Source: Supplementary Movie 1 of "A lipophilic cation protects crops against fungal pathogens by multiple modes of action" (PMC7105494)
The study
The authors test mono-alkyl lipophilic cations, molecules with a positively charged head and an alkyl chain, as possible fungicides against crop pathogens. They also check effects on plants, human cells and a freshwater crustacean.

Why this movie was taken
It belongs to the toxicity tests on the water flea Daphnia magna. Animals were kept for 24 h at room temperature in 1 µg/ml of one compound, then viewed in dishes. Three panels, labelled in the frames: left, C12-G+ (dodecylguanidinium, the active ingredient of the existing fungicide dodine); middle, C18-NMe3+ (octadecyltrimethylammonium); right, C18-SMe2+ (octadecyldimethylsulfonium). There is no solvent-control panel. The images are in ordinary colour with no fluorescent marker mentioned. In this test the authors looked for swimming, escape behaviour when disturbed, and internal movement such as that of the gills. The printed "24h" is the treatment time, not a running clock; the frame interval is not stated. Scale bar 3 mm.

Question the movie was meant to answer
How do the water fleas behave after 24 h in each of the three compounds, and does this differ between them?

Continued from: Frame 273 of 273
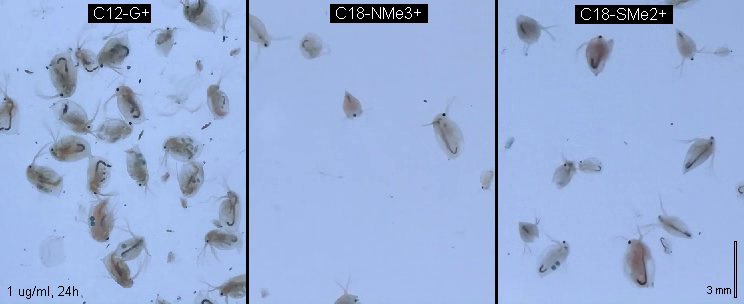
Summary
Daphnia swim by sweeping paired second antennae backward and then resetting them, which needs timed nerve signals, opposing muscles and ATP. Inside the carapace, finer limb beating serves feeding and gas exchange. After 24 h of exposure, this system stayed active in both C18 compounds. Times are frame numbers because the interval is unstated.

By frame 30 the C18 animals were travelling and turning. Separate strokes and pauses were clear in C18-SMe2+ by frame 74, abrupt turns in C18-NMe3+ by 96, and head-first jumps there by 139. Around 180, two touching C18-NMe3+ adults parted promptly. Paired strokes (214), sustained rowing (220–254) and continued swimming (273) followed in C18-SMe2+. Activity varied, and a few small animals barely moved.

C12-G+ animals kept their places and postures from frame 1 to 273, without a visible antennal stroke. One exception lay inside the shell: from about 183 to 250, brood bodies in one motionless female rearranged, then settled. In fungi this compound inhibits mitochondrial respiration and in one species also damages the plasma membrane (PMC7526662); either could explain immobility here, but the movie does not test mechanism.

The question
The movie answers the swimming part clearly and the rest partly. C12-G+ animals were immobile throughout (compare frames 1, 86, 139, 190 and 273), while most in C18-NMe3+ and C18-SMe2+ swam and turned (30, 74, 139, 190, 254, 273). The two C18 compounds did not clearly differ, since animals moved in and out of view and were not counted.

Escape was not tested with a visible disturbance; partings after contact were usually delayed, the promptest being near 180. Limb or gill beating was not resolved, even in a live C18-NMe3+ adult holding still (212–246), so its apparent absence in C12-G+ is not evidence of death. The brood movement in one C12-G+ female adds to that caution. Without a solvent control, normal vigour in the C18 groups is unproven.

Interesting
1. In one C12-G+ female, dark bodies in the brood chamber shifted and regrouped (183–250) while her body and the other broods stayed fixed. I am confident of the movement but not of the cause: living embryos, the mother's abdomen, whose movements normally help pump water through the brood (PMC7540781), or a small intruder such as the flatworms known from Daphnia broods (PMC12100763). Film immobile mothers at higher magnification, score heartbeat and embryo movement, then isolate the broods, with controls. Other broods are visible in C12-G+ from frame 1 and in C18-SMe2+ from about 258.

2. One small animal in each C18 compound stayed quiet for long periods and moved mainly when a neighbour did: in C18-NMe3+ at 149–150 and 190–192, in C18-SMe2+ at 160–169, beginning with a nearby adult's power stroke, and at 223–231, as an adult swept across it. Wakes and pushes are the likeliest cause, so these animals may be unable to swim, weak beforehand, or resting. Confidence is moderate for the wake and low for the reason, as other juveniles swam actively. Test age-matched animals over a dose series, scoring touch responses and heartbeat.

3. Some animals are more deeply pigmented than neighbours, including immobile C12-G+ and swimming C18-SMe2+ individuals (273). Daphnia make much more haemoglobin in low oxygen (PMC2678976), so this could reflect oxygen history; diet and lighting are alternatives. Confidence is low. Measure haemoglobin spectroscopically before and after exposure, alongside dissolved oxygen and swimming.

